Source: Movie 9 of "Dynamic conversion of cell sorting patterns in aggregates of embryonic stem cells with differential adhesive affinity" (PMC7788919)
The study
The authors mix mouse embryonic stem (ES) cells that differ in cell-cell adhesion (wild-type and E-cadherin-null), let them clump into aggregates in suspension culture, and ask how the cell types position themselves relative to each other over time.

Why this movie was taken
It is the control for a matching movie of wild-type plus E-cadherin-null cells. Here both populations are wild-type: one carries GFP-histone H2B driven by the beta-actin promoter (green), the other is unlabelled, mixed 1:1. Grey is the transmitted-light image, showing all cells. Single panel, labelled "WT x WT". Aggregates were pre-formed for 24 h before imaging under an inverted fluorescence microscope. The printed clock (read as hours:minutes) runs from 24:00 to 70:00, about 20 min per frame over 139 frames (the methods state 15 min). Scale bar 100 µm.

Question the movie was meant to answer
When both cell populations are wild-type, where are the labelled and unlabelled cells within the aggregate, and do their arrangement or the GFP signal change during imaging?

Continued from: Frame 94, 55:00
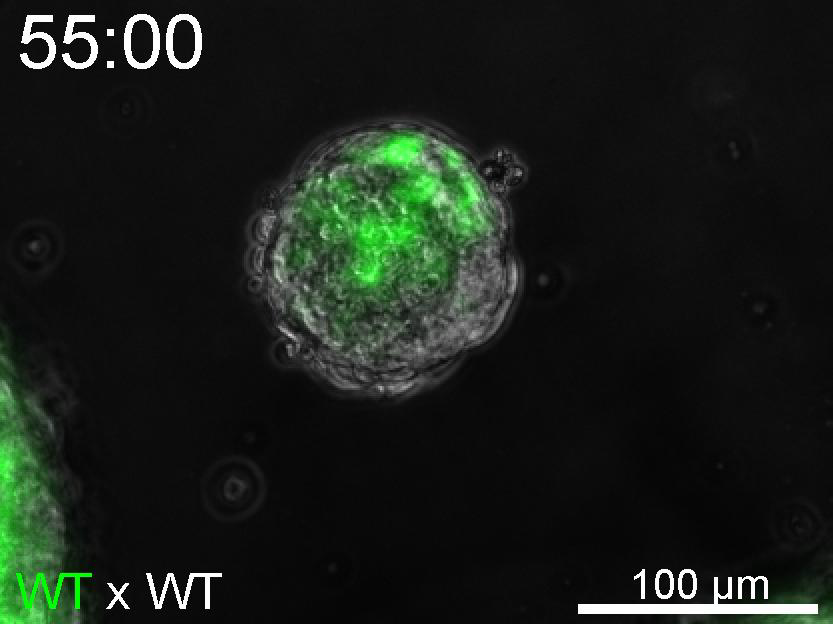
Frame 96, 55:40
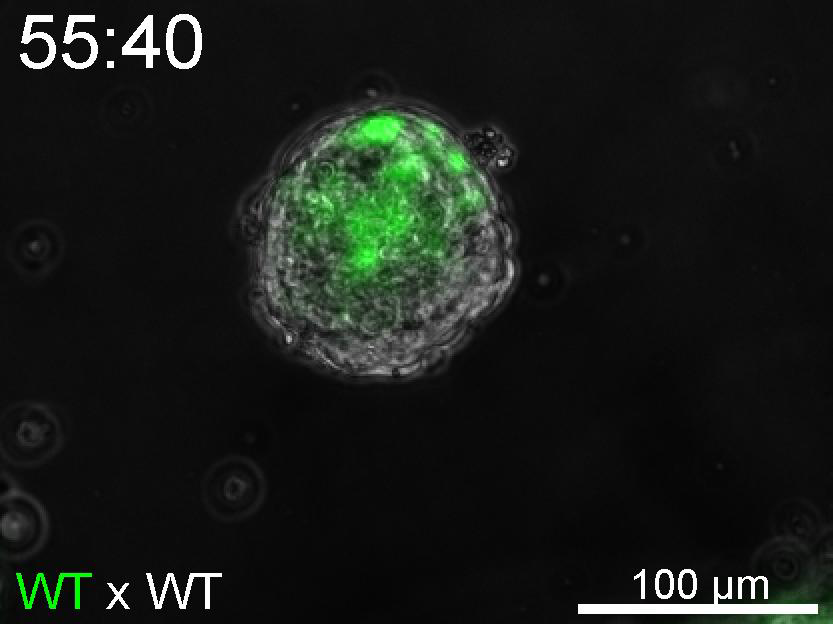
The wild-type aggregate holds its size and its labelled neighbourhoods over these 40 minutes while its surface keeps remodelling. It stays about 110-115 µm across, but its outline becomes slightly less circular, tapering toward the upper labelled end, with a straighter left flank. Several rounded cells on that flank flatten or leave the profile, and one low bulge remains. E-cadherin contacts and cortical tension could draw such cells flush, though a small tilt during the aggregate's upward drift could do the same. The beaded clump, probably dead cells, stays attached.

H2B-GFP remains bright in the superficial upper cluster and the central patch, while the arc along the upper right flank resolves into separate foci. That is too quick for much division or a change in expression, so slight turning, focus or small cell shifts are likelier. Labelled cells still reach the surface above, and the lower margin stays largely unlabelled, so there is persistent patchiness without sorting into layers.

The larger aggregate drifts away without touching it, so this was not a fusion.

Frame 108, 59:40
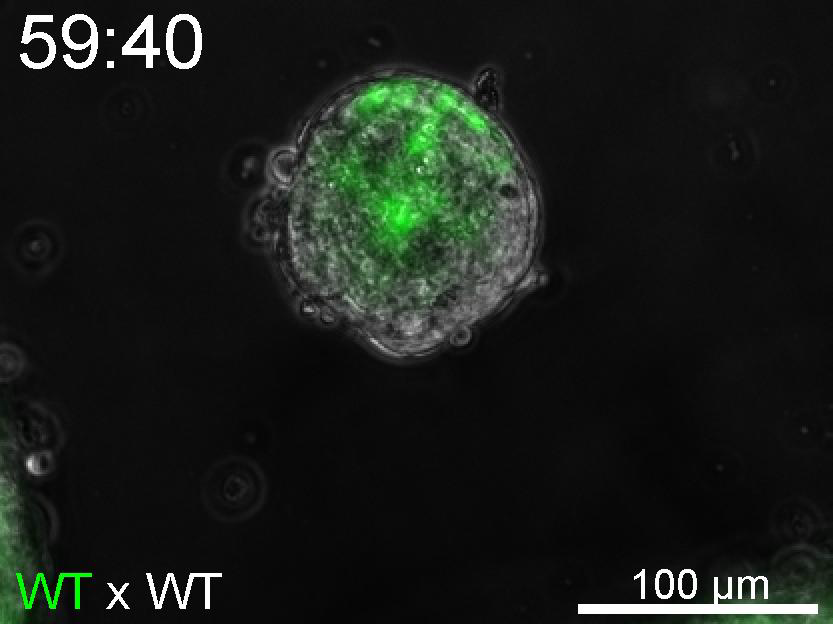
The wild-type aggregate rounds off its surface while shedding or extruding a few cells, and its overall size changes little over these four hours. It reaches roughly 115 by 120 µm, less than a tenth more in estimated volume, so division may be partly offset by cell loss or tighter packing, though growth in depth would be missed. Much of the outline becomes a thin, smooth contour, consistent with surface cells flattening under E-cadherin adhesion and cortical tension. Against it, small unlabelled spheres stand out singly along the lower edge, and by 59:40 on the left flank. They look like extruded cells or large blebs, though death is untested. The beaded clump narrows to a dark spike, perhaps by losing fragments or turning.

The superficial upper H2B-GFP cluster stays intense until about 58:40, then breaks into dimmer foci, while the central patch contracts to a compact focus. Local cell rearrangement or a slight tilt could do this. Labelled cells still reach the upper edge and the lower right stays mostly unlabelled, so neighbourhoods persist without sorting into a core and shell.

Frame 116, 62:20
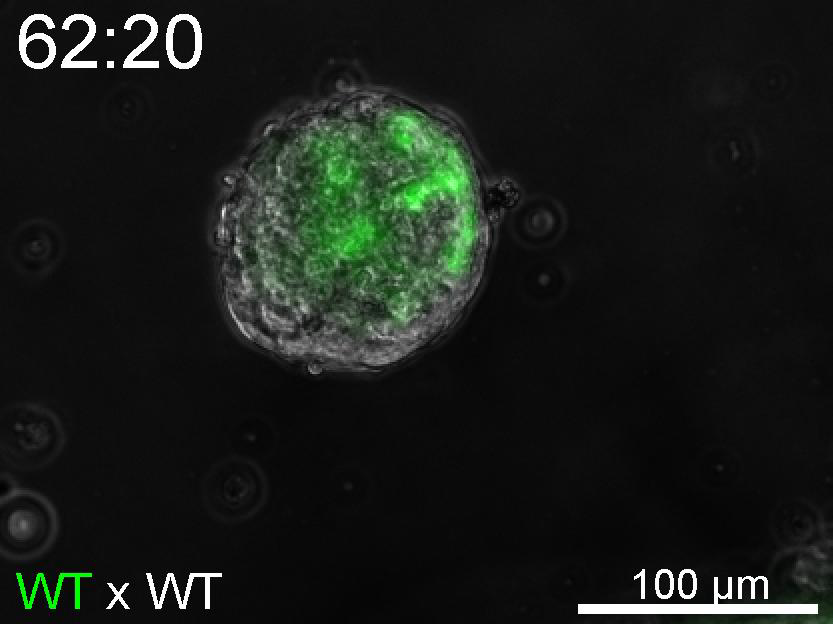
The wild-type aggregate turns as one cohesive body, carrying its labelled and unlabelled neighbourhoods round with it. The beaded clump swings from the upper right shoulder to the right flank, a turn of about 40°, and the small sphere on the lower edge moves round similarly. The peripheral H2B-GFP arc travels beside the clump, while the mostly unlabelled sector shifts from lower right to the bottom. Local migration would not move all of these together, so passive turning is likelier, with E-cadherin contacts presumably holding the cells in place.

Some change remains after allowing for the turn. The arc becomes brighter and more continuous, with an inward spur, while the central patch loosens by 62:20. Small cell shifts, tilt or focus could do this; the recovery shows that the earlier dimming of the superficial cluster was not lasting label loss. Labelled nuclei again lie within about a cell's width of the edge, without a labelled core. Overall size hardly changes, and small unlabelled cells still stud the left flank.

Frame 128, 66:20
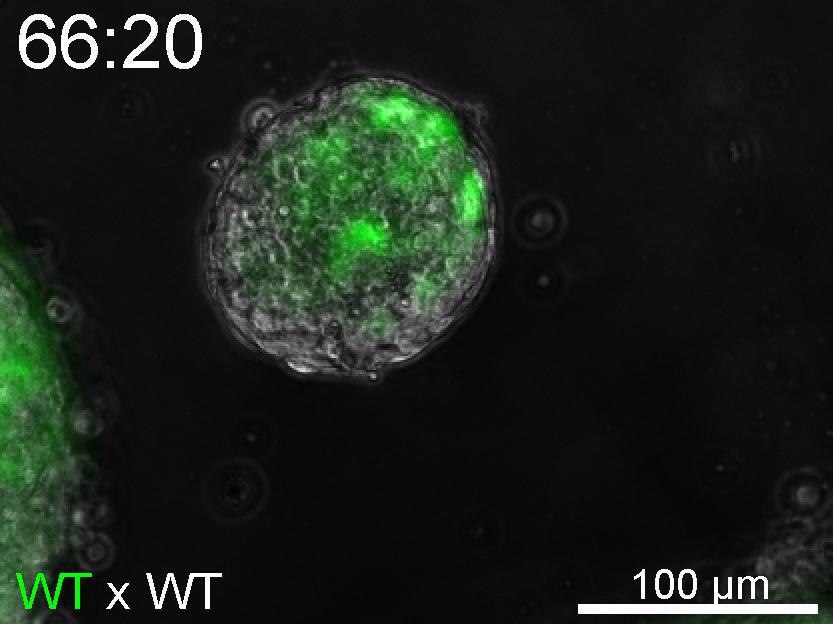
The wild-type aggregate swings back part of the way it had turned and grows again, keeping its neighbourhoods intact. The beaded clump returns toward the upper right shoulder and the lower sphere moves round with it, a reverse turn of roughly 15-20°, less than half the earlier one and complete by about 63:40. The clump then fades to a remnant, either shed or tilted out of focus. Diameter rises to about 125 µm, most plausibly through division, although flattening could contribute.

H2B-GFP stays bright near the upper right surface, where the arc resolves into a broad upper patch and a short flank patch by 66:20. The central patch tightens from 63:00 and then holds, so it is probably a real local group of labelled cells. The bottom stays largely unlabelled, though small dark bodies appear there from about 64:00, perhaps dying cells or debris. A thin, smooth, mostly unlabelled boundary now surrounds much of the aggregate, consistent with flattened surface cells, but labelled cells lie directly beneath it. This remains patchiness without sorting. A large labelled aggregate drifts in nearby without touching.

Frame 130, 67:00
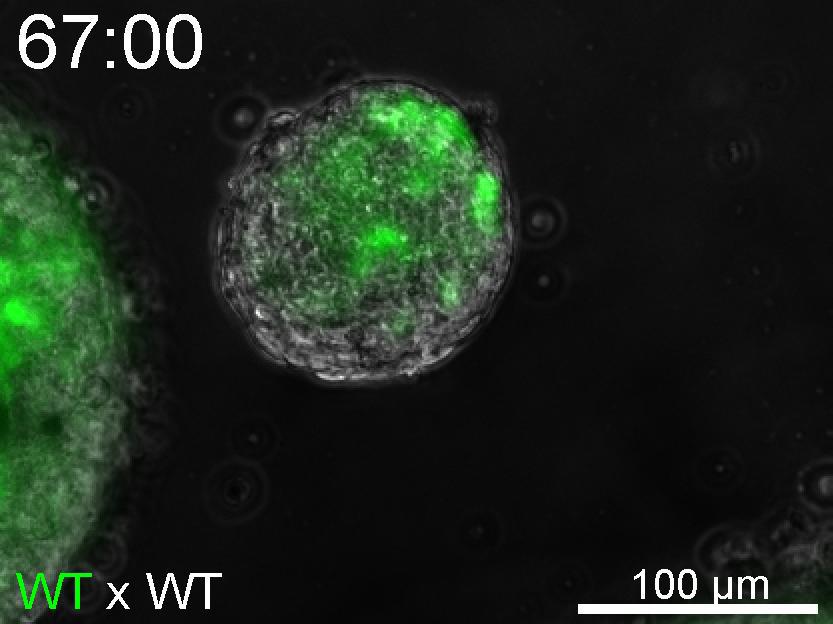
The wild-type aggregate sheds a loose cell or fragment while the rest of the ball keeps its arrangement. A small unlabelled sphere beside the upper left margin appears paired at 66:40; by 67:00 one sphere stands clear and another stays against the surface. Weak E-cadherin attachment or extrusion of a dying cell could explain this, though death is untested. A pointed unlabelled protrusion lower on that flank swells at 66:40, then no longer projects by 67:00, so it settled back, detached or turned out of profile. The dark bodies at the bottom also fade, leaving a smoother contour.

The upper, flank and central H2B-GFP patches keep their relative positions and much the same brightness as the aggregate drifts a few micrometres, so neither sorting nor expression changes visibly. Diameter stays about 120-125 µm. The large aggregate drifts closer, narrowing the gap to roughly 40 µm without contact. Its own labelling is also patchy, with a dimmer edge that may partly reflect thickness and focus.

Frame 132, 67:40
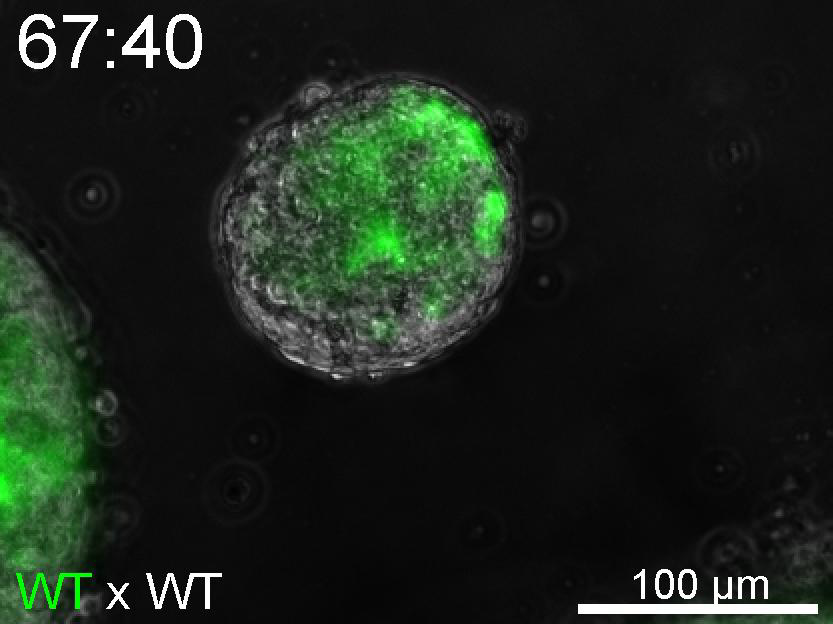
The wild-type aggregate turns as one cohesive body again, keeping its labelled neighbourhoods in register. The upper and flank H2B-GFP patches, two small lower foci and the surface-bound sphere all move clockwise, mostly by about 10°, over 40 minutes. Such coordinated motion fits passive turning of cells held by adhesion, presumably through E-cadherin, rather than migration. The central patch broadens slightly and the lower foci sharpen, which small tilt, focus or cell shifts could explain, so neither sorting nor a change in expression is evident. Diameter stays about 125 µm.

A beaded clump is clear again on the right shoulder, so those probably dead cells were not all shed as I had allowed. The free sphere has left its place by 67:20, confirming detachment, while its former neighbour stays attached.

The large aggregate drifts away without contact. Its edge now shows a thin, smooth contour with a few unlabelled spheres, so some of its earlier raggedness was probably orientation or focus.

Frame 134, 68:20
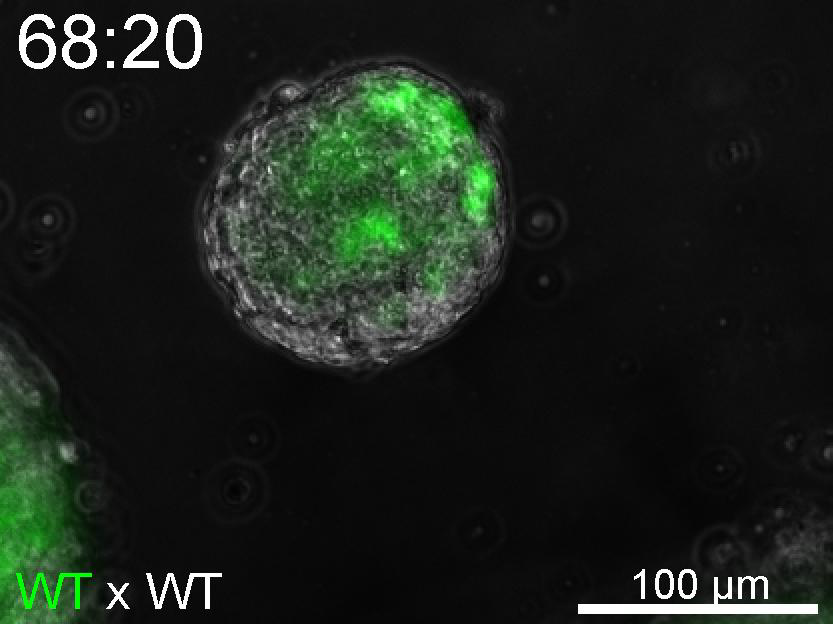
The wild-type aggregate rocks back by roughly 5°, reversing about half of its previous small turn, and its labelled neighbourhoods go with it. The upper and flank H2B-GFP patches, the attached sphere and the beaded clump all shift the same way while the ball drifts a few micrometres. This again fits passive turning of cells held by adhesion, and back-and-forth rocking argues against directed cell migration. The two lower foci move slightly further and dim, and the central patch softens, probably from tilt, focus or small local shifts. The flank patch shrinks at 68:00 and recovers by 68:20, too quickly to mean a change in histone content.

At the surface, a small unlabelled sphere projects from the bottom margin at 68:00 and is gone by 68:20. It was a brief bleb, or a loose cell that detached or turned out of profile. Diameter stays about 125-128 µm, without detectable growth or sorting. The large aggregate recedes further without contact.

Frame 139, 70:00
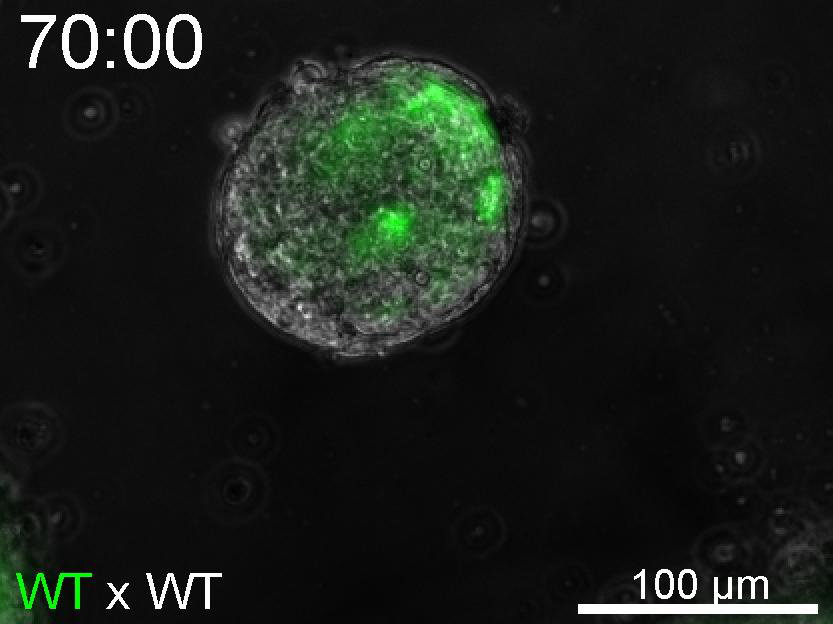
The wild-type aggregate ends the movie as a cohesive, nearly round ball of about 128 µm, its labelled and unlabelled neighbourhoods still unsorted. The upper and flank H2B-GFP patches stay just beneath the surface. The central patch tightens into a compact focus by 68:40 and holds, while the lower foci fade. Summed GFP drops by roughly a fifth between 68:40 and 69:20 and partly recovers, too fast for histone turnover, so focus or a small tilt is likelier.

Bulges along the left flank flatten into a thin contour by 70:00, as cortical tension and E-cadherin contacts would favour, although an unlabelled sphere protrudes higher up from 69:20. The bottom sphere reappears at 68:40 before fading, so its earlier absence need not have meant detachment.

Over the whole movie the aggregate widened about 1.8-fold from 70 µm, probably by division. Its summed GFP rose more than fourfold to about 44:40, then held roughly level while the estimated volume more than doubled, so labelled signal thinned out without a net loss. Labelled cells now lie both inside and near the edge: the outer zone has about a third of the interior's mean GFP, against about a twentieth at 28:00. The early core-and-rim look therefore lasted many hours but was not stable sorting. Lopsided patches are what chance assembly and clonal growth would leave when adhesion is matched.

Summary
Wild-type ES cells bind one another mainly through E-cadherin, and adhesion with cortical tension rounds them into a ball. At 24:00 the aggregate is about 70 µm across, knobbly, with H2B-GFP nuclei in one off-centre patch. By 28:00 the labelled region lies within a mostly unlabelled rim, while neighbouring larger aggregates join and probably begin fusing (25:40–28:00). Surface cells repeatedly bulge and settle back. Summed GFP rises more than fourfold by 44:40, then stays roughly level. The main body reaches about 94 µm by 47:20, with a smoother contour and labelled cells near its upper edge. From about 48:00 the broad labelled area breaks into foci. An unlabelled knob, dark and granular by 47:00, is a beaded clump by 52:40, probably dying cells. By 62:20 a labelled arc lies just under the surface; the whole ball has turned about 40° and then rocks, carrying its neighbourhoods with it. At 70:00 it is nearly round, about 128 µm, with separate central and peripheral labelled patches. Division is the likeliest source of growth, though individual divisions were not resolved.

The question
The movie answers this partly. Labelled and unlabelled cells occupy clustered neighbourhoods, and their arrangement changes. Until about 38:00 the label forms an interior group: the outer 12 µm has 3–11% of the interior's mean GFP, where an evenly labelled ball would give about half, so thin-edge dimness is not enough to explain the rim. The label then becomes more peripheral and more lopsided, and by 70:00 the outer zone has about a third of the interior's signal, with one sector still almost unlabelled. That argues against stable sorting into core and shell, as expected with matched adhesion, but it is not an even mixture either. In a companion wild-type movie, aggregates of 24–44 h are also patchy; some have unlabelled rims and others labelled cells at the surface. The companion 48 h confocal stack shows labelled and unlabelled nuclei interspersed up to the surface, with very uneven brightness, and published wild-type mixtures looked like a checkerboard at two days (PMC3925315). Widefield patches may therefore overstate segregation. GFP changes too: it rises, then plateaus while the aggregate keeps enlarging. One followed aggregate in widefield, with turning and focus changes, cannot separate cell movement, unequal growth and expression change.

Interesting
First, after the plateau the GFP per estimated volume falls to about a third of its peak near 40:00 (compare 41:20 with 70:00). Large passing aggregates are also about half as bright at 67:00 as at 27:00–28:40, so the cause is probably not peculiar to this aggregate. Labelled cells may dilute or silence the transgene or be outgrown; bleaching, focus and light loss in thick tissue could mimic this. Confidence is high that the signal thins, low in its cause. Test with a constitutive second label in the other population, confocal counts and flow cytometry.

Second, the late aggregate has a thin, smooth, mostly unlabelled boundary over labelled cells (62:20, 70:00). It could be flattened surface cells or early primitive endoderm. In other embryoid bodies only a small percentage of outer-layer nuclei carry GATA6 or GATA4 on day 3, peaking around day 7 (PMC3994041), so a mature endoderm layer would be early here. Confidence is moderate in the flattening, low in the identity. Stain for GATA6, SOX17, laminin and E-cadherin.

Third, diameter grows about 1.8-fold, roughly sixfold in volume if spherical, or about 2.6 doublings in 46 hours: one per 18 h or so. ES cells in serum with LIF are reported to cycle in 11–14 h (PMC6541595). The beaded clump and shed spheres suggest death makes up some of the gap, but compaction or flattening could mislead. Confidence is low to moderate. Test with caspase-3/7 reporters, EdU and three-dimensional nuclear counts.

